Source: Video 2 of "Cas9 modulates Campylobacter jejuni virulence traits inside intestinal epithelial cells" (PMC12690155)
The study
The authors compare C. jejuni wild-type strains, which produce the CRISPR-associated protein Cas9, with isogenic cas9 deletion mutants, and test cell envelope, antibiotic susceptibility, motility and behaviour with human cells.

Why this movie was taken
To record motility and swimming patterns in liquid. Bacteria were diluted to an OD600 of 0.2–0.4 in 2 ml cell culture medium pre-heated to 37 °C and filmed immediately, with an Olympus phase-contrast fluorescence microscope and XM10 colour camera at ×40. No fluorescent label is mentioned for these recordings; the image looks like phase contrast. Single panel, 248 frames, 720 by 576 pixels. Frame interval, duration and scale are not stated, and no clock or scale bar is visible in the first and last frames. The paper does not identify individual objects in the field.

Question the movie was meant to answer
Do bacteria of this strain move in liquid medium, and if so, what do their movement patterns look like?

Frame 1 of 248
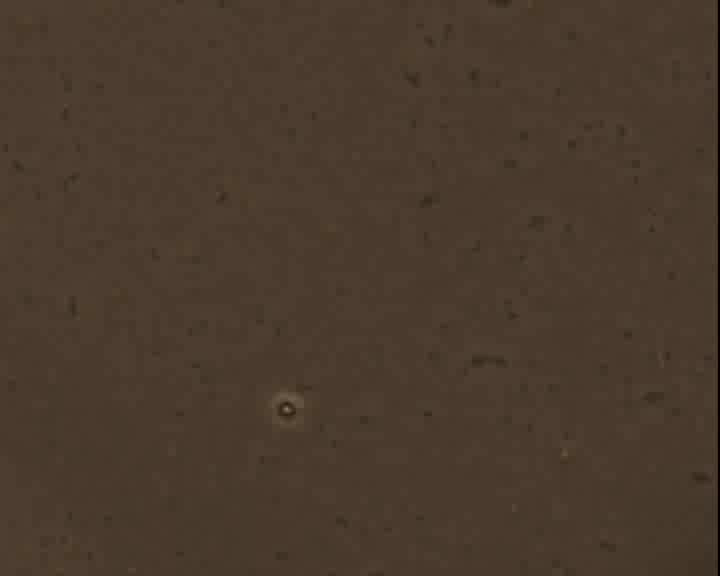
Campylobacter jejuni, probably the GB11 mutant lacking cas9, is suspended here in warm culture medium as scattered single cells, free to swim. From other work, each cell is a slender helical Gram-negative rod, usually with one flagellum at each pole, turned by ion-driven rotary motors. The trailing filament pushes; the leading one wraps around the cell body and adds thrust mainly in viscous fluid, and in ordinary broth only about half of swimming cells showed a wrapped filament [PMC7332011]. Motor reversals, biased by chemotaxis signalling, swap the two roles and redirect the cell.

Cas9 is a CRISPR nuclease, not a motor part, so any effect of its loss on swimming would probably be indirect, for instance through gene expression or the cell envelope in which the flagella are anchored. The movie asks whether such cells still move, and along what paths.

At this instant the cells probably appear as the sparse, short dark specks, with a few longer ones that could be cells lying flat, chains or pairs; compression hides any helical shape. The round, haloed body is much more refractile, and its core spans about two short-cell lengths, so it is more likely debris or a droplet than a coccoid cell. One frame cannot separate swimming from Brownian jiggling, drift or attachment; displacement relative to neighbours will.

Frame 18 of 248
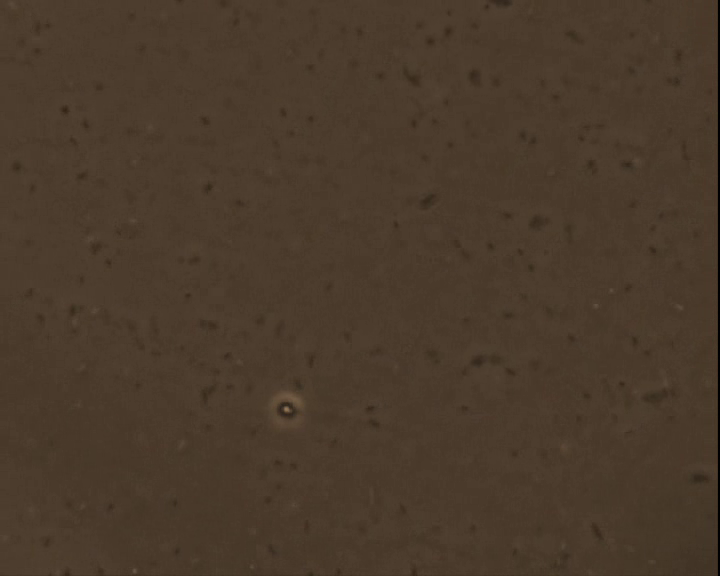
Some of these C. jejuni cells are already swimming, because neighbours move differently and one closes a full loop. Above the haloed body, a short cell runs round a tight ring about two of its own lengths across between frames 2 and 17. Neither a current, which would carry its neighbours along, nor Brownian jiggling makes a closed ring; a flagellated cell turning close to a wall does. Bacteria swimming near glass are known to circle because drag differs between the side facing the wall and the far side [PMC7834020].

Beside the stationary curved chain or clump, another short cell advances steadily for about three of its own lengths from frames 7 to 18, while a neighbour a few cell lengths away takes a different course and a third stays almost in place. If this is the mutant, Cas9 is not essential for propulsion.

The slow cells could be stuck, energy-depleted or lacking working flagella. The haloed body and larger dark bodies stay put, so they are probably attached or debris. The population is denser than frame 1 suggested, since compression hid many cells there. Other cells appear and fade, probably by crossing the focal plane, and no motor reversal can be identified yet.

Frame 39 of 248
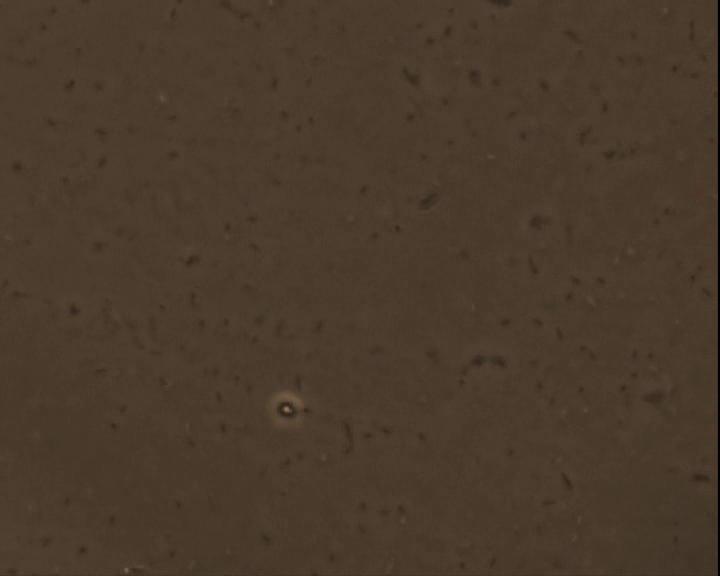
The C. jejuni cells now make a stronger case for active swimming, because they hold separate courses. A short cell travels nearly straight toward the haloed body for several of its own lengths and ends beside it, while a neighbour just behind its starting point creeps the opposite way. Elsewhere a longer cell or pair advances about three lengths along its own axis on a different heading. Motion along the axis is expected of a rod pushed by polar flagella; shear could also align a rod, but a single current would not produce these divergent neighbouring paths.

Neither track shows a reversal, so both motors probably kept one rotation sense, though brief reversals could be missed. The approach to the haloed body is probably chance; nothing shows attraction or attachment. The chain and several dark bodies remain fixed, so the population is mixed: some cells travel while others, perhaps attached or without working flagella, do not.

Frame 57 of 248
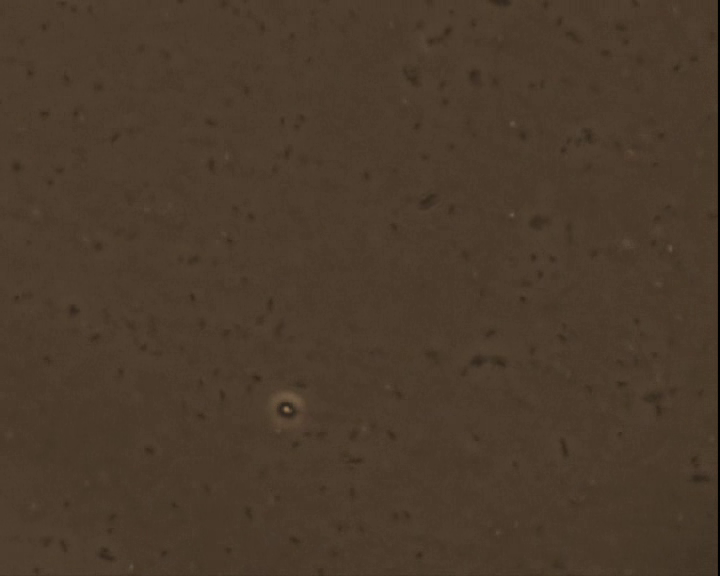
At least some of these C. jejuni cells are swimming persistently. One short cell from the region near the haloed body runs diagonally for more than ten of its own lengths, bending only slightly and never visibly stopping, while a cell that starts beside the fixed chain takes a slower, curved path the other way. Such sustained, unlike courses point to flagellar thrust rather than Brownian motion or a common current.

A short cell lying just above the haloed body does not travel at all, but spins. It keeps its position while its axis swings round and round in one sense, about two full turns in these 18 frames. It is probably held by one pole or a flagellum, so that a working motor turns the cell body instead of driving it forward; random rotation would not keep one direction for so long.

A longer cell or pair below the haloed body pivots steadily through about a quarter turn or a little more while advancing only a little over one length. Its polar flagella may be pulling unequally, though shear or partial attachment could also turn it.

The cell that arrived beside the haloed body disappears within a few frames, supporting a passing encounter. If this is the mutant, losing Cas9 does not prevent long runs or motor rotation.

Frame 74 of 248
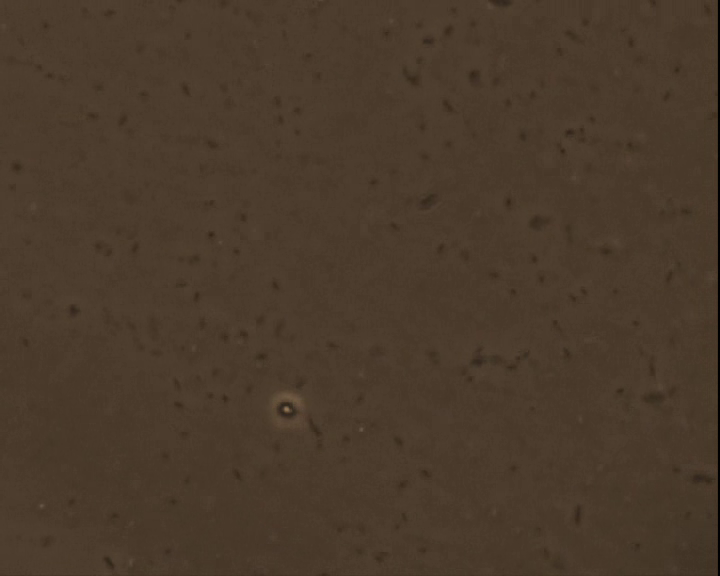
Two longer C. jejuni cells (or end-to-end pairs) now swim on nearly opposing headings, strengthening the case for flagellar propulsion over a common current. One, below the chain, advances about three of its lengths along its own axis with little change in orientation, as polar thrust would predict. The other moves toward the haloed body while swinging from roughly crosswise to steeply tilted, then almost halts beside it between frames 71 and 74.

That turn may reflect unequal thrust from its two flagella or shear, and the slowing could come from drag near a surface, brief contact or a motor pause. It has not backed away, so a reversal is not shown, and attachment cannot be judged yet.

The chain itself stays fixed. Its outline grows more jagged because a short cell creeps up to it and others appear alongside, too slowly to tell swimming from drift. Division is not needed to explain this.

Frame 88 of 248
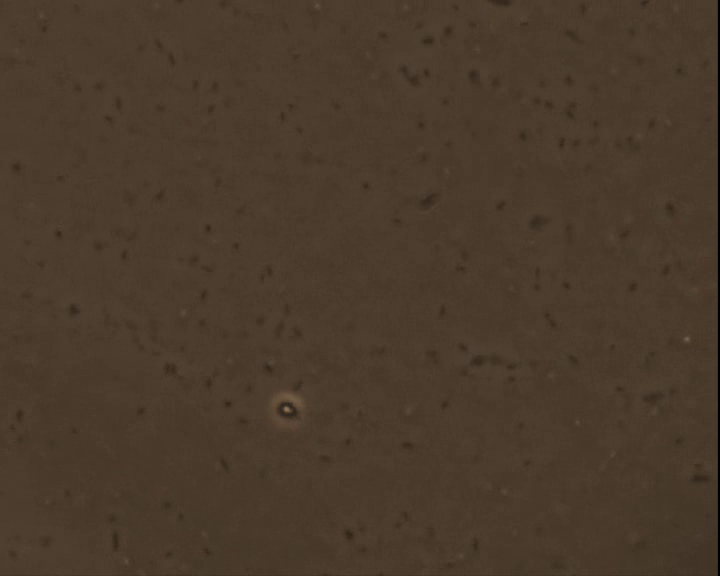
Two C. jejuni cells pass very close to each other and then part, again showing that each moves under its own control. Between the large fixed dark body and the chain, two short neighbours merge into a single outline around frames 76 to 79. By frame 81 they are separate, and by frame 88 one has gone roughly five or six of its lengths, bending its course near the end, while the other shifts only about one length. This is far too fast for division. They probably crossed at slightly different depths or touched briefly, and because they overlapped, it is unclear which cell left.

The longer cell beside the haloed body did not stay halted: it tilts further, creeps closer along its axis, fades by frame 86 and is gone by frame 88. The earlier slowing was therefore not a full stop. The creep could be weak flagellar thrust against surface drag, and the cell probably left focus or became hidden at the body's edge, so attachment remains unproven.

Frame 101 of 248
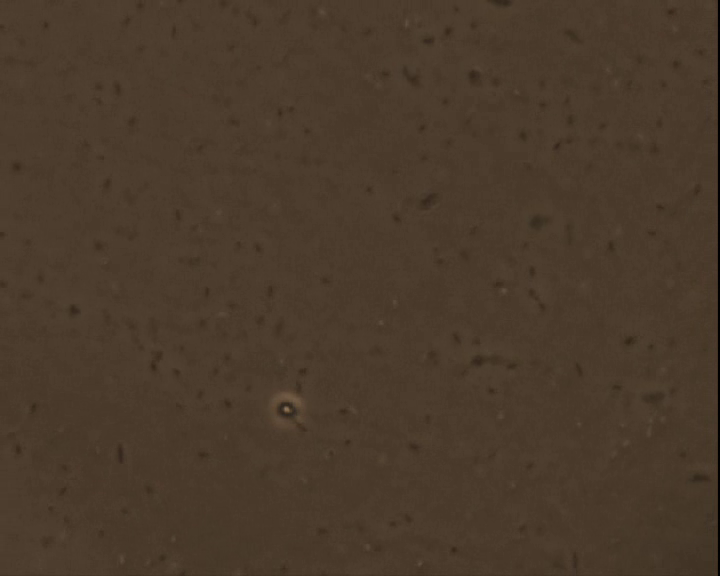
A long C. jejuni cell, or end-to-end pair, probably backs out of the haloed body, which would be the first motor reversal seen here. The rod that slid in along its own axis by frame 87 stays hidden for about ten frames, its tip probably just showing through the halo's upper rim near frames 91 to 95. From about frame 97 a rod of similar length emerges at the same edge and slides out along nearly the same line. Nothing leaves on the far side. Turning round in so little space is unlikely, so motor switching, which is known to send C. jejuni back along its path [PMC7332011], fits best; a hidden U-turn or a second cell cannot be excluded.

Elsewhere the cells keep making sustained runs. A long cell or pair far from the chain advances about four of its lengths along its own axis, leaning briefly near frame 95 and straightening without losing course, as expected of a stiff rod driven by polar flagella.

Below the large fixed dark body, one cell cuts sideways past its neighbours, briefly merging with one near frame 97, then continues. Two others converge nearly end to end between frames 88 and 97 and remain close. Some apparent chains or dividing pairs may therefore be chance alignments; adhesion is not shown.

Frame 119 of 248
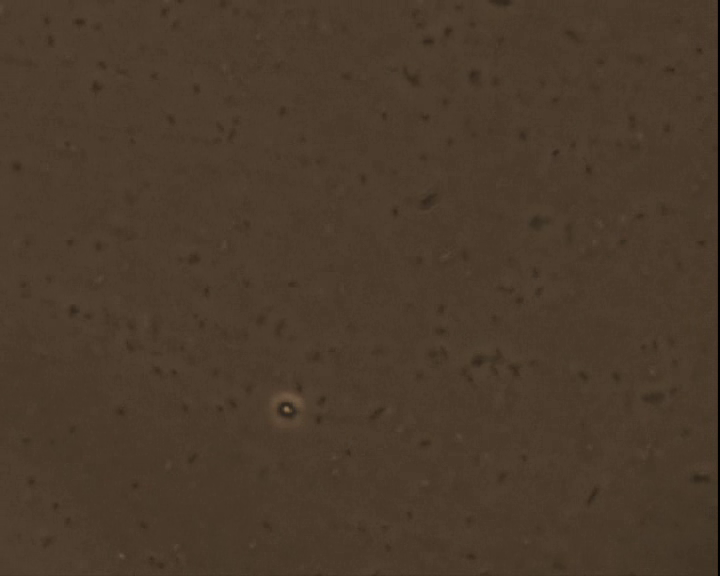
A long *C. jejuni* cell, or end-to-end pair, clears the haloed body and steers a broad curve. The rod that emerged there earlier moves off along its axis, swings through nearly a quarter turn between about frames 107 and 113, then advances on its new heading. This gives clearer evidence against lasting attachment. Because body and path turn together, with no visible backing up, this looks like a curved run rather than a reversal. Uneven thrust from the two polar flagella, drag near the glass or contact during departure could bend it; the filaments remain unseen.

Far below the chain, another long cell advances about three or four lengths, seems to slow near frames 107 to 113, then leans and moves on. A brief motor slowdown or drag could explain this.

The pair below the large dark body gives way to several separated cells, favouring chance alignment, though identities are uncertain. The chain gains short neighbours by frame 119, probably passing cells; too fast for growth.

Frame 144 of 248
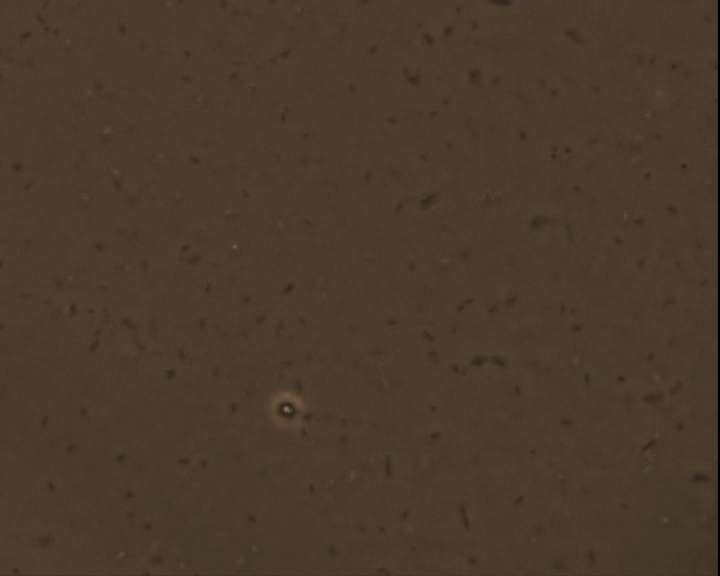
A long C. jejuni cell, or end-to-end pair, reverses in full view. The rod that left the haloed body straightens and meets a short cell at its leading tip around frames 123 to 125. From frame 126 it runs the opposite way along its own axis for about three of its lengths, fastest up to frame 130 and then slowing to a stop by frame 144. It can be followed in every frame, and its axis never swings through a half-turn, so it backed up rather than turned round. Switched motor rotation, with the two flagella exchanging roles, would explain this and is known from labelled C. jejuni [PMC7332011]. Whether touching the short cell triggered it or merely coincided cannot be told.

Far below the chain, another rod runs steadily for about three lengths, gradually tilting, while a third travels a different way and swings its axis.

Three short cells above the chain instead creep sideways together, keeping their spacing, which suggests passive drift or a loosely linked group. Some slow movements noted earlier may therefore not be swimming.

The chain is again a smooth arch by frame 127, so most of its added neighbours were passing cells; one short cell lingers beside it.

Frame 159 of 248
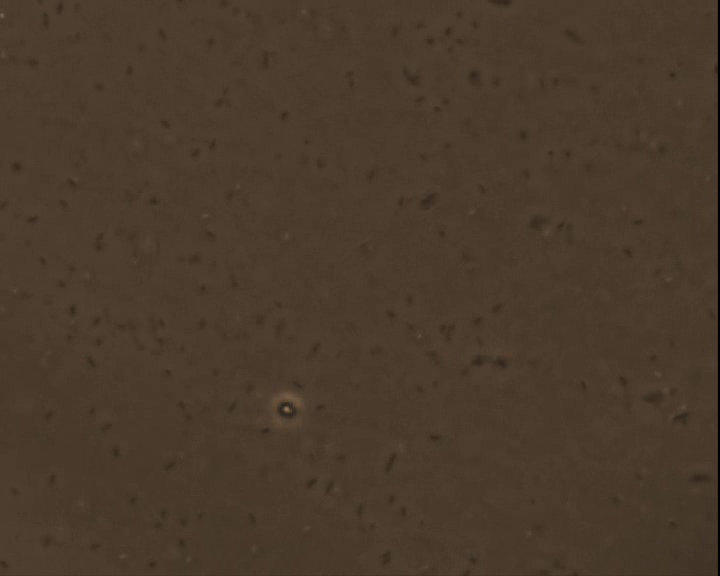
The long C. jejuni rod that reversed now makes no headway: it stays within a fraction of its length while tilting gradually away from upright. A motor pause, balanced thrust from its two flagella or surface contact could hold it there, and slow rotational diffusion or shear could tilt it. A run, a reversal and then a halt is the kind of stop-and-go swimming expected of a cell with a motor at each end. The other long rod keeps moving outward along its axis, swinging its lean from one side to the other.

The haloed body has two short cells on different courses beside it. One approaches from below in a smooth, shallow arc for about eight of its lengths, slowing slightly by frame 159. The other skirts the body's lower rim for roughly four lengths and leaves on the far side, so close contact need not mean capture. Just above the body, the spinning cell stays in place but turns through most of a circle, so it is still probably tethered. A shared current cannot explain a neighbouring run, detour and spin at once; flagellar motors fit best, with the arc probably reflecting surface drag or slightly uneven thrust.

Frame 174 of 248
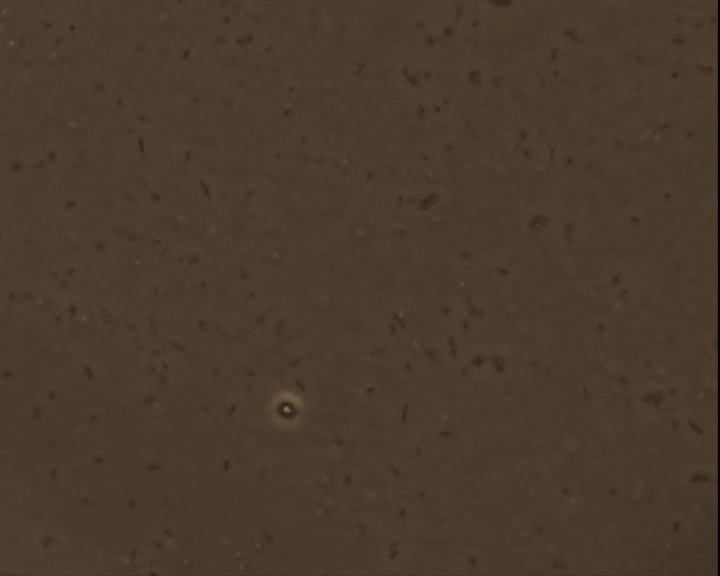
The long C. jejuni rod that had halted between the haloed body and the chain reverses a second time. From about frame 159 it runs back the way it came, along its own axis and without turning round, covering about two of its lengths by frame 168 while becoming more upright, then almost stops. Run, stop and run back is how C. jejuni is known to swim when its motors switch [PMC7332011], so both poles of this cell can probably lead.

Up and away from the haloed body, another rod shows that swimming is three-dimensional. Faint and pale at first, it glides about five of its lengths along its own axis, nearly straight, and turns dark by frame 174. Phase contrast can invert when a cell changes depth, so it probably climbed or dived into focus under steady flagellar thrust.

Nearby, a single long outline at frame 167 resolves into two cells, and one moves off the other way by frame 174. That is too fast for division, so some long "cells" are probably brief overlaps.

Beside the haloed body, one short cell departs on a steady course and the one below is gone. The spinning cell above it makes roughly another half-turn, then holds its angle after about frame 169.

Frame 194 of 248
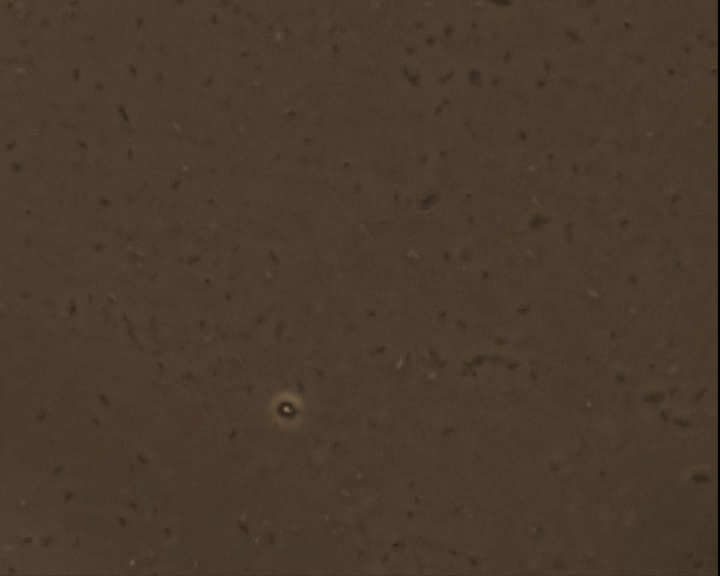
A long C. jejuni rod far from the haloed body swims back and forth along one axis. It halts dark at frames 174 to 177, backs away about one length and turns pale by frame 182, so it probably left focus. It returns dark by frame 186 and runs on past its earlier place, sliding by a short cell near frames 188 to 192, and is slowing by frame 194. It never swings round, so motor switching explains this better than drift, and the motion is partly in depth.

Elsewhere cells change course while neighbours stay put. Below the large dark body, a short cell creeps a few lengths, then hooks round between about frames 187 and 194 and starts back. It turns through a curve, so uneven thrust or surface drag explains this better than a reversal. A second short cell probably crosses the same area several times faster before fading.

The rod between haloed body and chain resumes moving and fades, probably leaving focus. Another rod slides slowly to the chain's near end and lingers. The spinning cell above the haloed body has stopped turning and holds nearly one angle throughout, as if its motor had stalled or paused, or the cell had stuck more firmly.

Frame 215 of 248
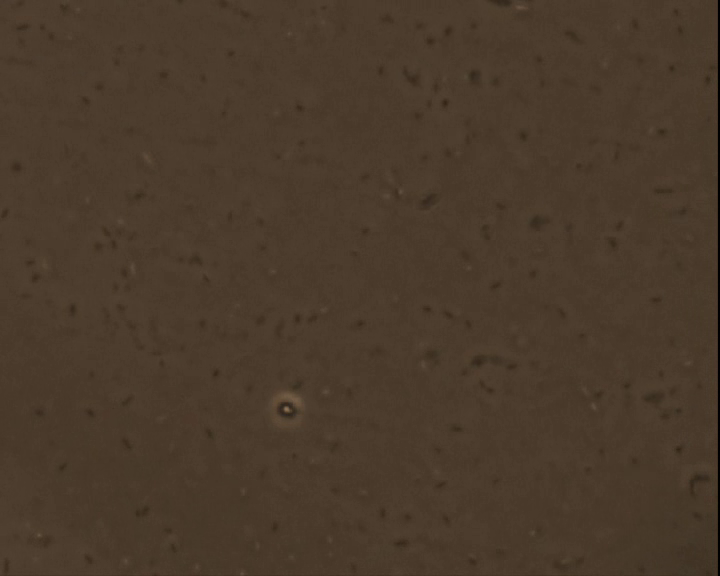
Long C. jejuni cells reverse and steer here. The rod far from the haloed body stops at about frame 196, then backs down its own axis for about three of its lengths, turning from dark to pale as it changes depth. Near frame 211 it stops and comes forward again by about one length. It is followed without a half-turn, so it has reversed at both ends of this path, as expected when polar motors switch together.

Another long cell, or end-to-end pair, makes a steered run between two fixed dark bodies. It starts nearly crosswise beside the large body, swings steeply by about frame 208, then advances along its axis. By frame 215, a hooked outline at the neighbouring fixed body on the field's edge shows the cell against it or overlapping it. Turning before the run fits polar flagella pulling unequally, then together; brief contact or shear near the first body could also turn it.

The cell at the chain's near end slides slowly away by about two lengths, so its earlier lingering was probably not firm adhesion. After holding one angle, the cell above the haloed body starts to rotate again in its earlier sense, most of a turn by frame 215, so it probably remained attached with a motor that can still turn.

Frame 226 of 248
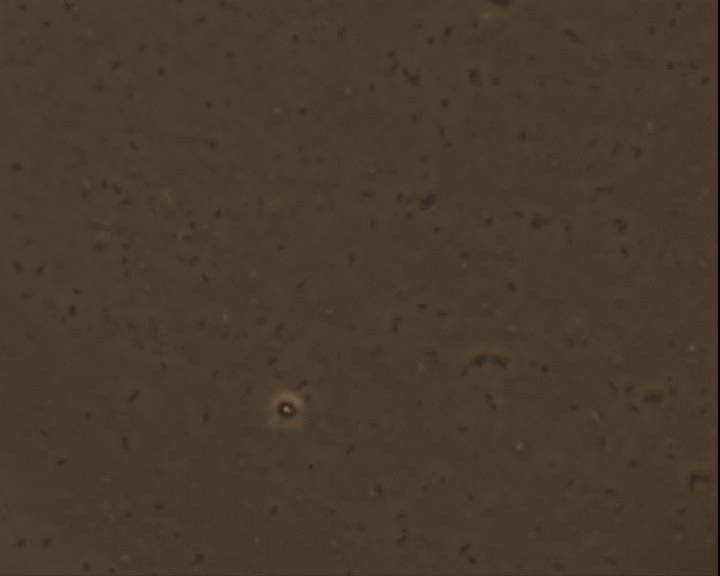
The C. jejuni population still mixes sustained runs with near-standstill. Far above the chain, a long cell or end-to-end pair advances about three of its lengths along its own axis, barely turning, as steady polar thrust would predict; flow along that axis cannot be excluded from this track alone.

At the field's edge, the rod that reached the fixed body stays: the hooked outline persists through frame 226, with the rod lying across or against the body. It may be caught there, or still pushing against it. At the other fixed body, between the chain and the field's edge, a short cell slides along the lower side and separates on the far side by frame 226, so contact there was not lasting attachment. Nearby, a pale rod makes little headway while a short dark neighbour creeps away; it may be paused, slowed by drag, or at another depth.

The chain loses its trailing end between about frames 222 and 226, probably as a loosely associated neighbour departs or leaves focus. The cell above the haloed body keeps turning in place, most of a turn in these frames, as a cell tethered beside a running motor would.

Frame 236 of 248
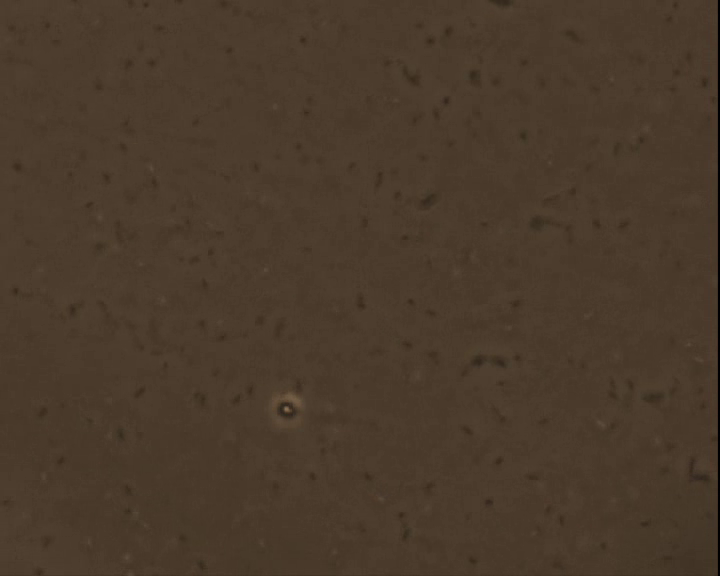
Several C. jejuni cells again run on separate courses. A long outline partway from the haloed body toward the chain resolves into two short cells by frame 228. One heads up and away, the other gradually down toward the chain, ending several lengths apart. Division does not complete this fast, so they were probably overlapping swimmers. The first may then meet a third cell, forming another elongated outline at frame 236.

A long rod above the chain slides two or three lengths along its own axis toward the large dark body, becoming paler by frame 236, as if thrust carried it through the focal plane. Another short cell covers about three lengths to the chain's end, while one below the chain barely moves.

At the fixed body on the field's edge, the rod that had run past it now slides back along its own axis by roughly one length between frames 228 and 236, turning the hook into an L. It retreats the way it came without turning, so this is probably another reversal, slowed by drag or loose contact with the body. The cell above the haloed body continues to turn in place in the same sense.

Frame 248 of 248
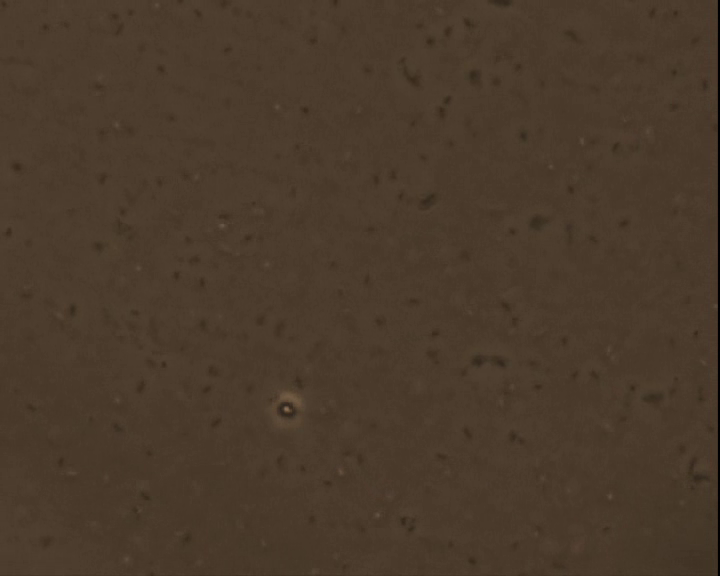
The C. jejuni cells end the movie still swimming on separate courses, with some neighbours nearly still. The elongated outline between the haloed body and the large dark body turns crosswise by frame 238 and is two cells by frame 240, which head roughly opposite ways and are several lengths apart by frame 244. This supports passing overlap rather than division. Another short cell moves about three lengths toward a nearly stationary neighbour and slows beside it; flagellar thrust with drag near a surface could explain this, but its pace alone does not exclude drift.

The cell at the chain's end is gone by frame 238, so it was probably only passing. The cell above the haloed body is still in place and still turning, most of a circle in these frames. Held since the start and rotating mainly in one sense, with stalls, it is the best candidate for a tethered cell with a working motor.

If this is the GB11 mutant, Cas9 is not required for directed swimming or for reversals: runs, curves, tight loops, halts and runs back along the same axis were all visible. Any subtler defect needs measured tracks compared with wild type.

